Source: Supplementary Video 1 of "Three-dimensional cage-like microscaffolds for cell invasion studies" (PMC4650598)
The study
The authors use two-photon laser writing to build polymer cages on glass (four pillars, 10 µm in diameter and 60 µm high, holding five mesh walls; about 50 µm per side) with three pore sizes. They culture human breast cell lines around them to see how the cells interact with the meshes.

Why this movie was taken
Fixed, stained samples give only a static picture, so live cells were filmed. The cells are MDA-MB-231, a human breast adenocarcinoma line from a metastatic site, with a cage of the smallest pores (about 3 µm²). No chemoattractant or surface treatment was used. Imaging is transmitted light (bright field, grey) without a fluorescent marker, on a confocal microscope with an incubator. Single panel after an opening title card; the square outline with circles at its corners is the cage with its pillars. Stacks had 1 µm steps over 60 µm; which plane is shown is not stated. Frames are 540 s apart. A clock is printed at lower left and a 100 µm scale bar at the bottom.

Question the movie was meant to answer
How do the cells behave near and in contact with the cage over time, and does the cage itself change shape?

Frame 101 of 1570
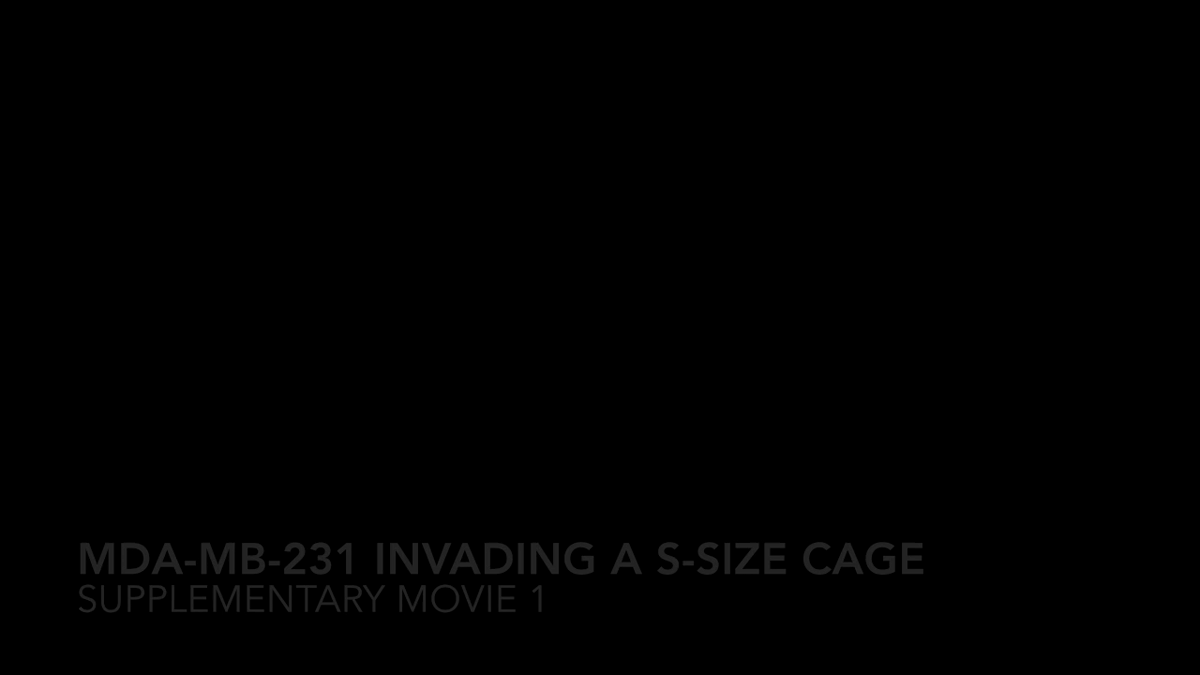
MDA-MB-231 cells are mesenchymal-like breast carcinoma cells that crawl largely as individuals. Actin polymerisation pushes out protrusions at the front, integrin adhesions grip the substrate, and actomyosin contraction pulls the cell body and nucleus forward. On this glass they meet a polymer cage with four side meshes and, presumably, a mesh roof as the fifth wall. Its pores, about 3 µm², are under 2 µm across if roughly square. Thin protrusions and soft cytoplasm could pass, but the nucleus, the cell's largest and stiffest organelle, is the likely bottleneck. In collagen gels, tumour cells generally stall below roughly 7 µm² when they cannot cut the matrix, and their proteases are unlikely to digest this polymer. To enter, a cell would therefore have to squeeze its nucleus severely, bend or stretch the mesh by force, or find a gap. With no chemoattractant, any entry would reflect spontaneous motility and contact with the structure. Filming tests how cells probe the walls and whether the cage yields.

The state of the cells is still unknown: this frame holds only the title card, with no cell or cage visible. Its word "invading" is the authors' description, which the coming frames must support.

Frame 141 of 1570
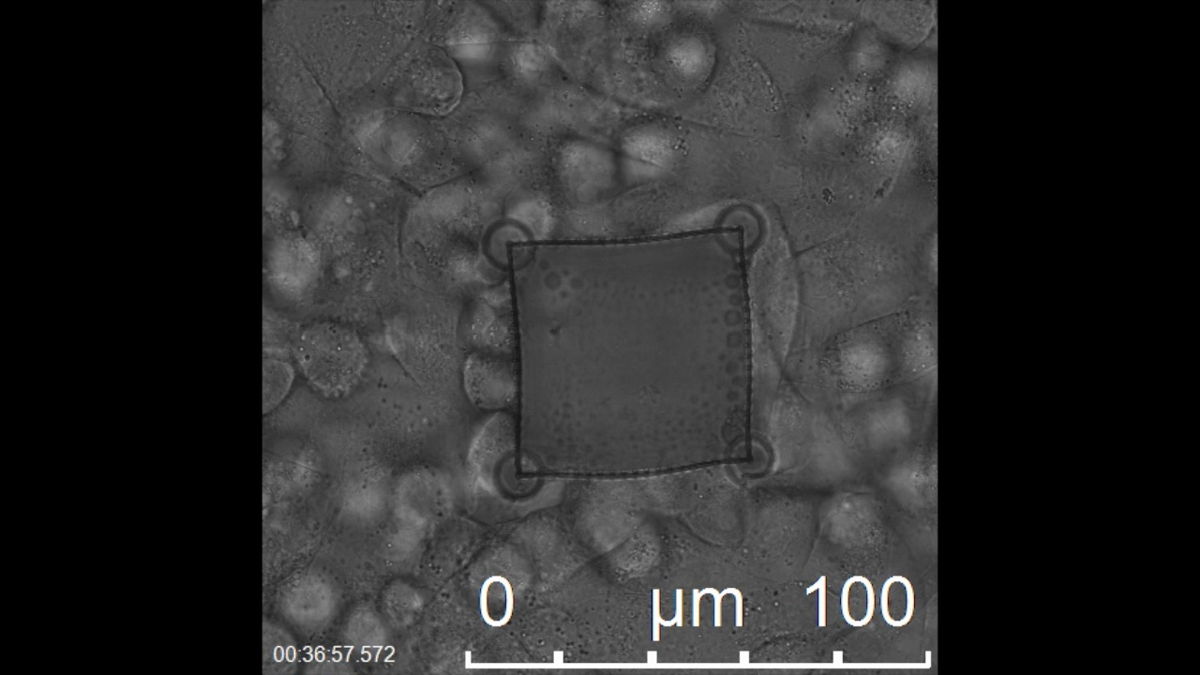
The MDA-MB-231 cells already crowd around the cage, and over the first 37 minutes they probe and spread along its walls; one appears to push part of itself inside and then withdraw it. Away from the cage, broad thin lamellae change outline between successive time points, as expected of fast actin-driven protrusion and retraction, while many rounder cells sit at other heights, either dividing, weakly attached or piled on neighbours.

Along one side wall a cell flattens between the two pillars, its free edge smoothly arched, suggesting tension between adhesions near the pillars. Against the opposite wall, cells press up as rounded lobes, which change in shape and number yet stop at the mesh.

A tapered cell part about 12 µm long lies inside the cage near one pillar at the start. Its tip moves about 7 µm farther along the wall by 9 minutes, its body then fades to a thin point that lasts until 27, and by 37 minutes that point has pulled back. This fits a protrusion that failed to hold, although leaving the focal plane could explain the fading, and its entry was not filmed. The walls are slightly bowed from the first image and hold that shape, so the bowing cannot yet be attributed to cell force.

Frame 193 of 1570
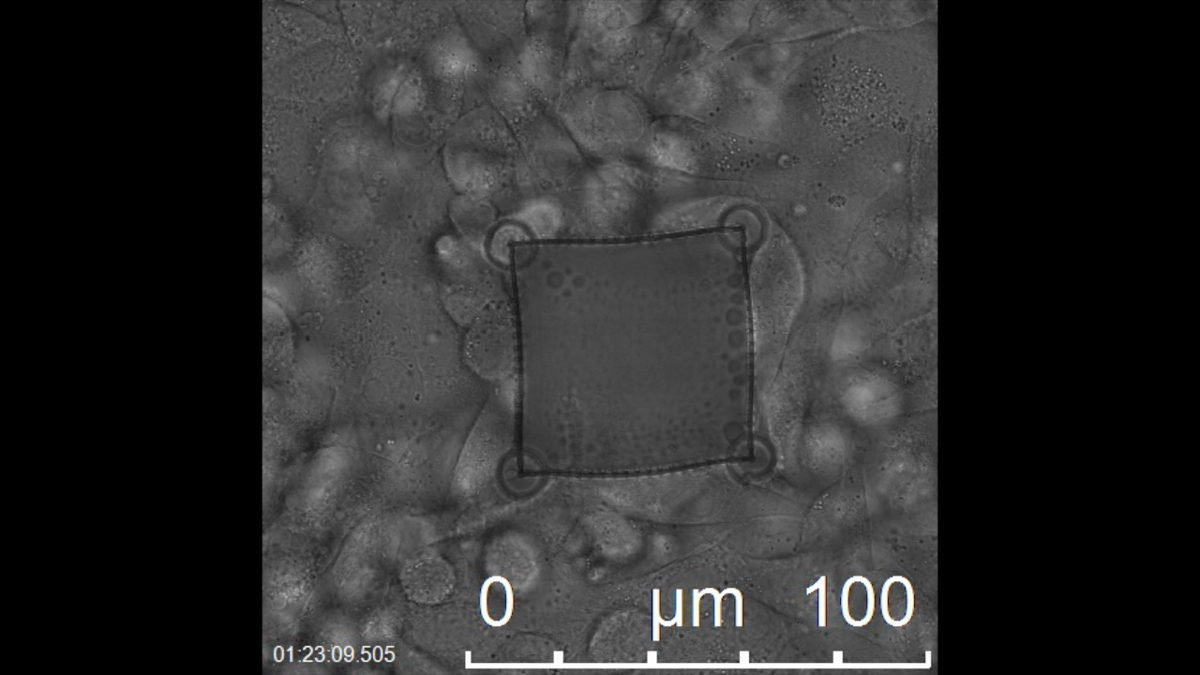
The cells at the cage switch between rounded and spread shapes over these 46 minutes, treating it more as something to grip than as an opening: no cell body crosses a wall. At one pillar, a rounded lobe flattens within about 20 minutes into a straight-edged sheet along the mesh. Beside it, another cell draws out into a thin band extending away from the pillar. Straight edges suggest actomyosin tension between adhesions, probably on pillar, mesh and glass.

Farther along that wall, separate lobes shift and give way to a broader cell, while others gather around the next pillar. The arched cell opposite narrows, then broadens again, so its edge is being remodelled rather than steadily advancing.

The spots inside keep their positions, so they are more likely features of the polymer than cells. The bowed walls and the pillar spacing do not change despite this remodelling, so any cell forces cause no resolvable deformation here, and the bowing probably predates filming.

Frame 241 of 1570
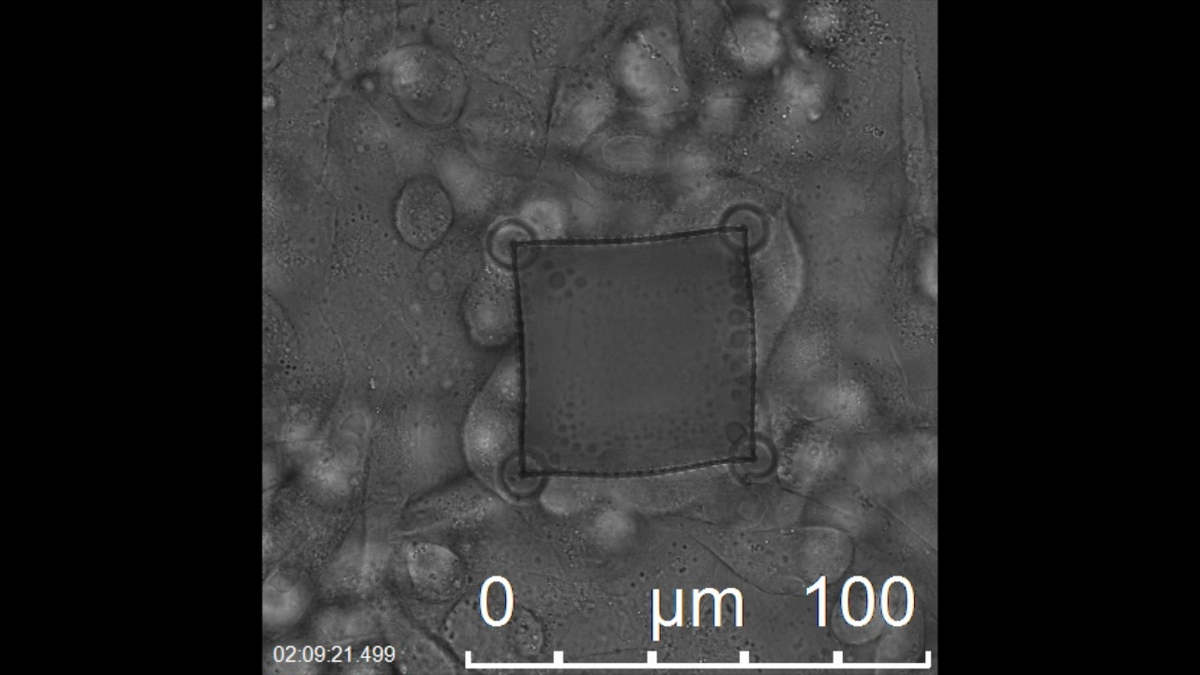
A cell gripping the cage lets go of its outer attachment and rounds up against it. The sheet beside one pillar kept its straight, taut free edge until about 1:51; by 2:00 that edge had become a convex bulge hugging the mesh and curving around the pillar. A switch within one 9-minute step suggests that an outer adhesion detached and actomyosin contraction gathered the cell onto its remaining attachments, supporting the earlier tension reading. The neighbouring wall does not measurably recoil, so that tension was probably borne mainly by glass or other cells, or was too weak to bend the mesh.

Farther along that wall, the lobed cell elongates toward the next pillar. The arched cell opposite withdraws from the lower part of its wall and concentrates near one pillar. A rounded cell that appeared off the cage by 1:32 becomes oval by 2:09; it might be dividing or respreading, but no daughters are visible. No cell body crosses a wall.

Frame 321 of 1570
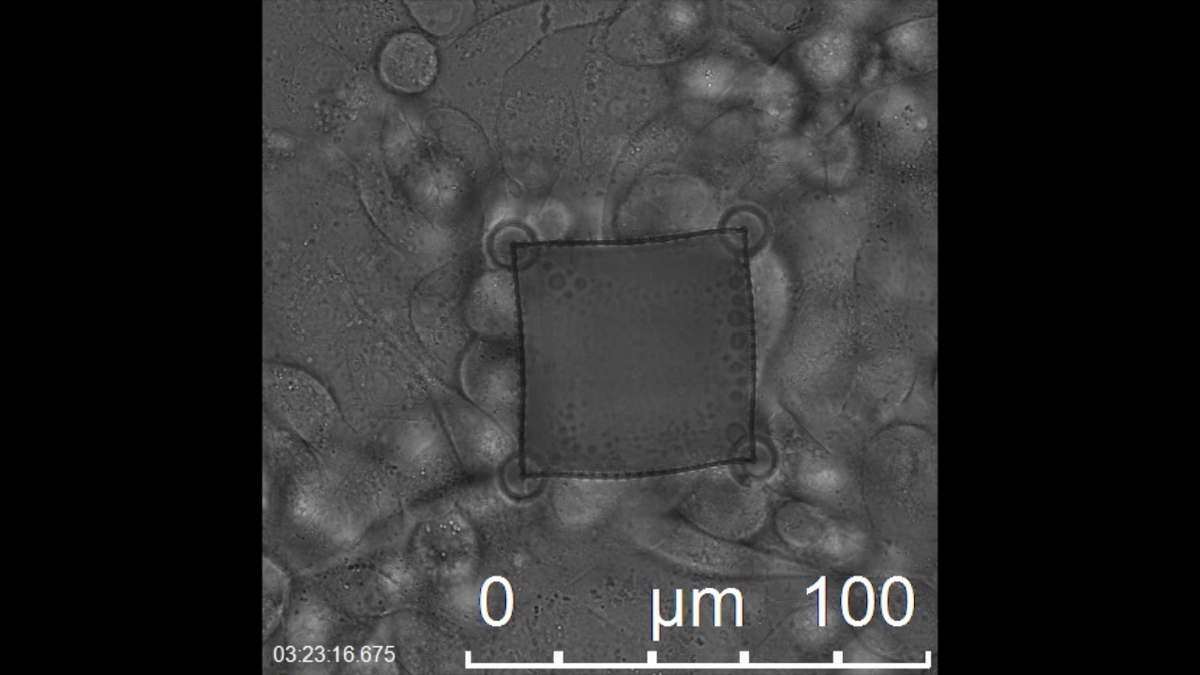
The MDA-MB-231 cells keep exchanging places along the outside of the cage, mostly sliding over its walls. The cell that rounded up beside one pillar seems to leave it: between about 2:37 and 3:05 its outline shortens and shifts along the wall toward its neighbour, ending as one of two domed lobes. The earlier outline already held two thick bodies, so separation of overlapping cells would look similar. Another cell with a slender process then occupies the vacated stretch. Either way, grip on the mesh is evidently reversible.

Just inside the lower wall near that pillar, a granular patch about 6 µm wide is present from 2:09 to 2:46. It could be a small protrusion pushed through the mesh or the edge of a cell at another height.

On the adjacent wall, a flat lobe beside the far pillar is replaced by a thicker, rounded cell body pressed flat against the mesh by 3:23. The arched cell around that corner withdraws its outer tip early, lengthens along the wall, then shortens again, without net advance.

The oval cell off the cage flattens by 2:28 with no daughters visible, favouring respreading over division. Another nearby rounds sharply by 2:55 and stays round; it may be entering mitosis or losing adhesion. The cage outline holds throughout.

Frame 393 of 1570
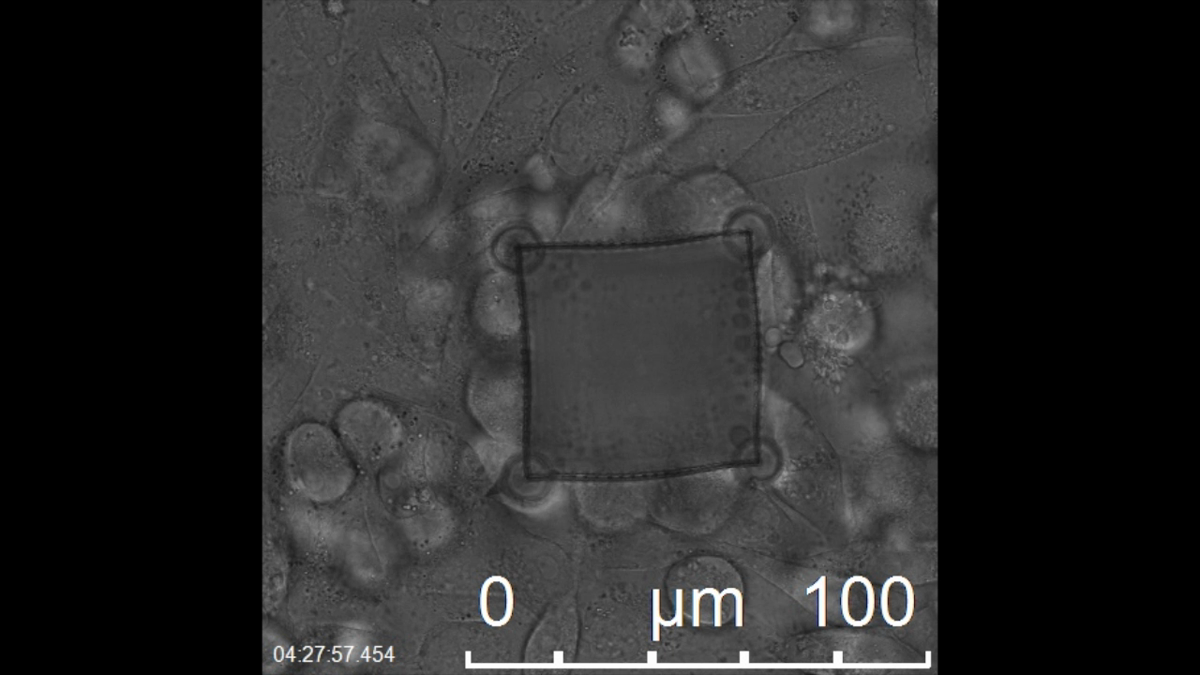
A cell beside the arched cell abruptly loses its spread shape and blebs, probably beginning apoptosis. It is flat and granular at 3:41. By 3:50 it has pulled in and carries large, smooth blebs, consistent with actomyosin contraction driving membrane off a weakened cortex. By 4:00 it is a compact ball, and at 4:27 it is still round, with clustered small blebs or fine projections and no respreading. Blebbing during detachment or mitosis remains possible: no daughters appear, and no marker reports death.

The arched cell narrows against its mesh near the pillar as this happens, so contact or local crowding may have contributed. On the adjacent wall, a cell draws out a long process away from the cage between 3:41 and 4:18, using the wall as an anchor rather than an entrance. Off the cage, a round cell becomes drop-shaped by 3:50, then elongates, favouring respreading over division.

No cell body crosses, and the cage holds its shape even beside the contracting cell.

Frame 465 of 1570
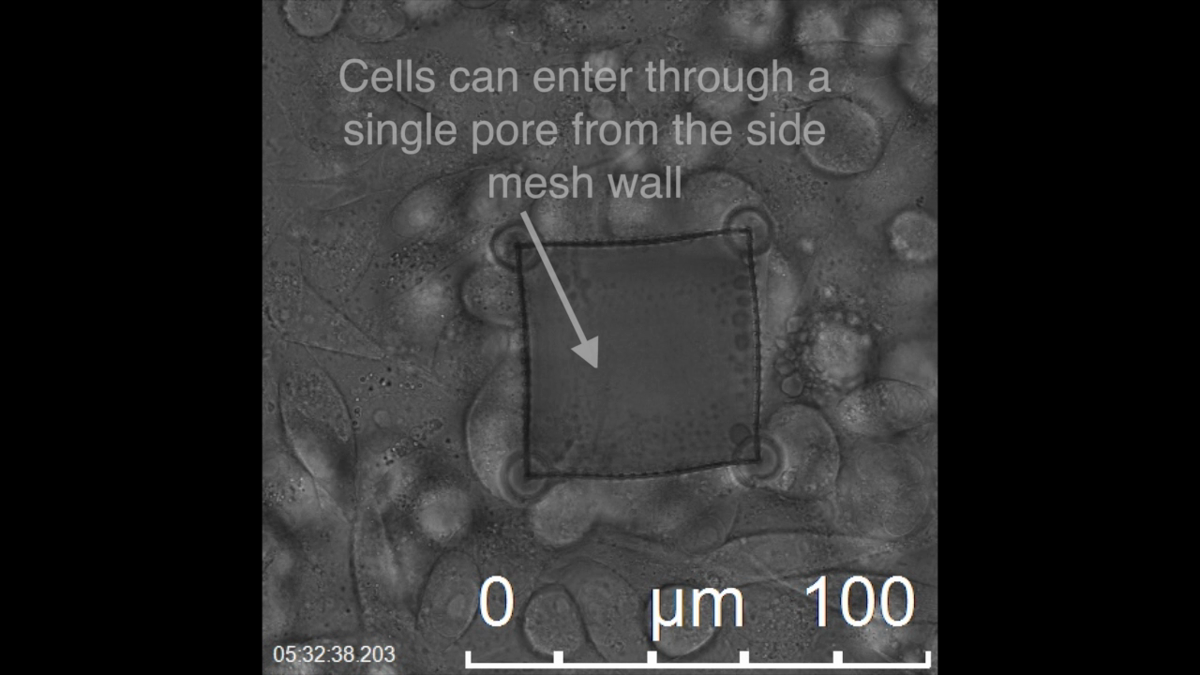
The authors' caption now claims entry through a single pore in a side wall, and a thin cell process does lie where it points. At 5:23 a straight process about 14 µm long runs inward from the lower wall, and by 5:32 its tip is about 19 µm inside, ending just short of the arrow. Shifting granular texture along that wall from 4:37, and a short bright line there at 4:55, suggest cells were probing before this. So thin a process, advancing about 5 µm in 9 minutes, fits actin-driven protrusion through a pore too small for a nucleus. No nucleus or crossing point is visible, and a process lying on the roof could look similar.

Outside, cells keep remodelling their grip. On one wall, a cell spreads into a smooth arch down to a pillar from about 4:46 onward. Near the opposite pillar, the spread cell becomes a compact lobe by 5:32, probably by contracting onto remaining adhesions.

Off the cage, a single oval cell at 4:37 is replaced by two adjoining round cells at 4:46, whose outlines become irregular by 4:55. This suggests division and respreading, although separation of overlapping cells fits too.

The blebbed cell stays round for another hour, strengthening the cell-death reading. The cage outline holds.

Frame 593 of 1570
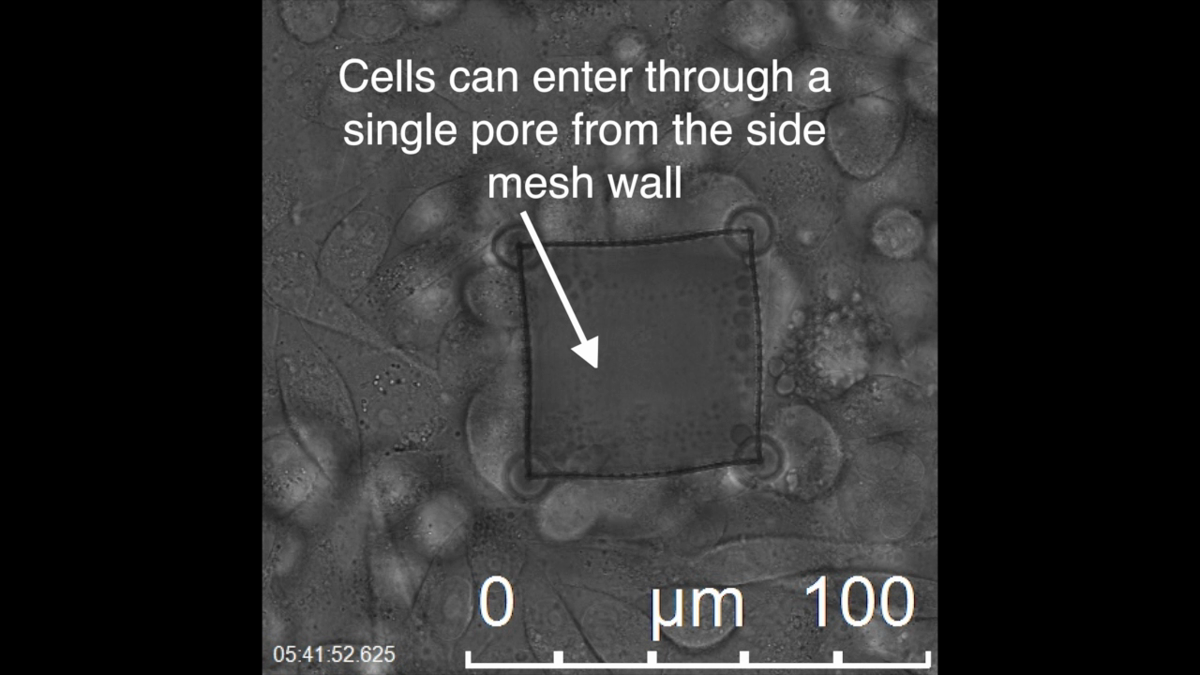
The thin process inside the cage disappears within this single 9-minute step, so this first thrust through the mesh was probably withdrawn, although it could also have left the focal plane. The movie was held at 5:32 for the caption. Short lobes only a few µm deep remain just inside the lower wall near the pillar, with granular texture around them, so probing may be continuing close to the mesh. No nucleus or cell body is visible inside.

Away from the cage, a broad, thin, granular cell comes into view beyond one pillar, probably by spreading or crawling, though a change in height could also reveal it. The large oval cell across the cage tapers toward one end, suggesting contraction or the start of a polarised shape. At the cage, the arched cell and the dome around the far pillar barely change, so their adhesions appear stable on this timescale.

The blebbed cell stays round and its blebs rearrange around a less distinct body, again without respreading. This fits continuing death but does not prove it. The cage keeps its shape.

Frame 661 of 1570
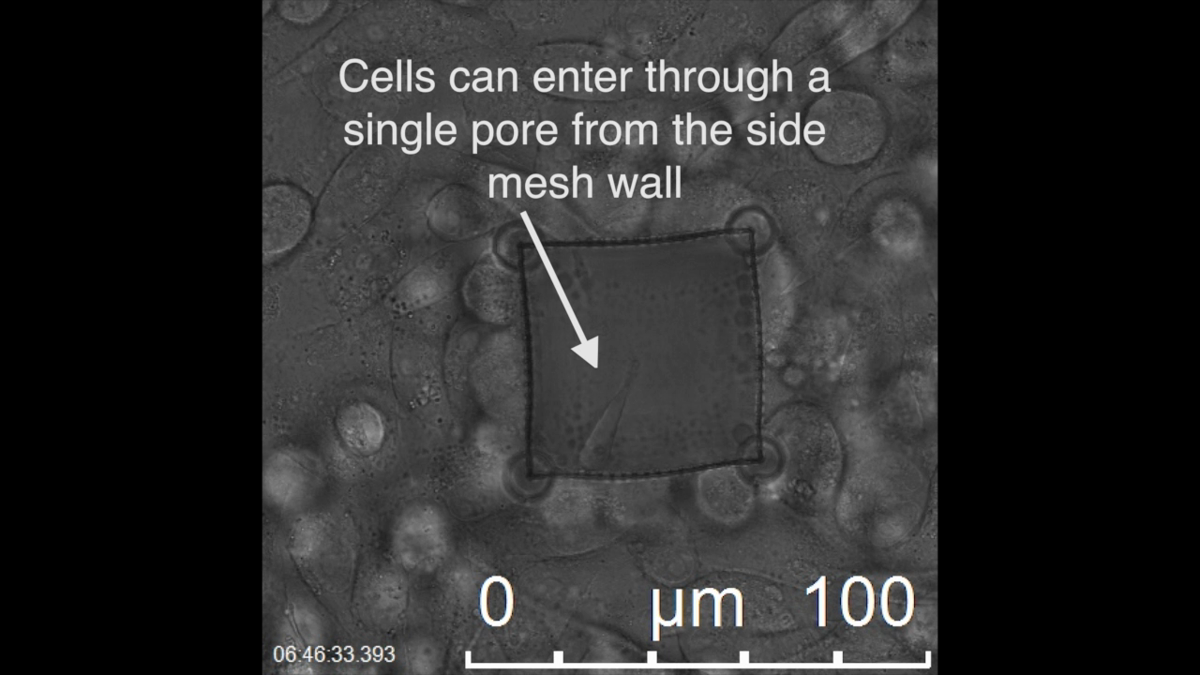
A cell now pushes a lasting part of itself into the cage, the best support so far for the authors' claim of entry. At 5:51 a broad-based process with a forked tip reaches about 15 µm inside the lower wall, starting a few µm nearer the pillar than the thin process that vanished. By 6:00 it is already a spindle about 18 µm deep and 5 µm wide, and by 6:46 its tip lies about 25 µm from the wall. Small ruffles at the tip fit actin-driven advance, with cytoplasm flowing in behind and swelling the process beyond the pore width. No nucleus is recognisable, so this shows a protrusion rather than a whole cell inside. The crossing point is not resolved, and a cell on the roof or slipping in at another height could look similar. From the opposite wall, a second, thinner process reaches about 12 µm inward by 6:46.

Outside, the arched cell gives up its taut edge near the pillar by 6:00, and broader overlapping lobes occupy the wall farther up, suggesting released adhesions. The blebbed cell fades to a blurred remnant with scattered vesicles, consistent with late death or drift out of focus. The walls still do not bend visibly, favouring cell deformation over mesh stretching.

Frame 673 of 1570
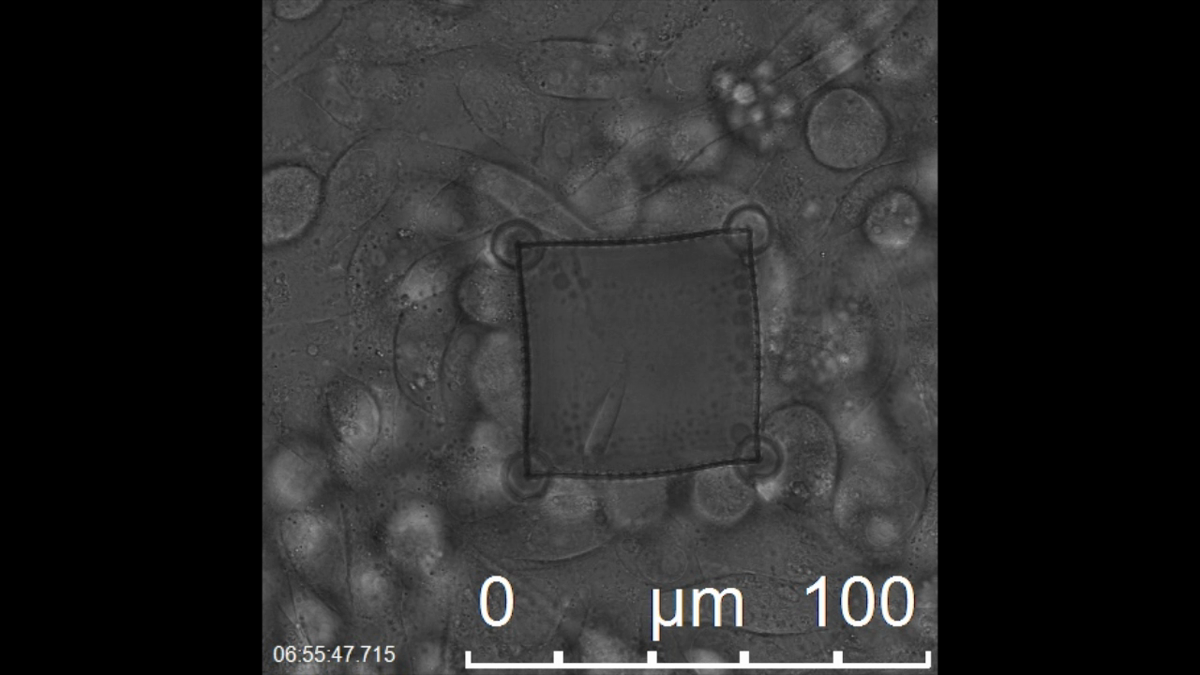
The cell parts inside the cage persist and extend slightly rather than snapping back. The spindle is still about 25 µm long, but its inner tip reaches one or two µm deeper, and its base tapers more clearly near the lower wall. This could mean cytoplasm is moving inward while a thin neck still passes through a pore, but no neck or nucleus is resolved, so a complete cell entry is still not shown. A slight change of height could also sharpen the taper. The thinner process from the opposite wall now extends about 15 µm inward, not far from where a spread cell outside tapers to the mesh, so that cell may be its source.

Outside, a cluster of bright blebs becomes visible off the cage within this one step, where the caption had partly covered the view. It may be a second dying cell, or debris that drifted in, since no intact cell can be followed into it. The earlier blebbed remnant remains a granular cluster, fitting late death. Elsewhere, a round cell becomes drop-shaped, probably beginning to respread or polarise. The cage holds its outline, so the processes impose no resolvable load on the mesh.

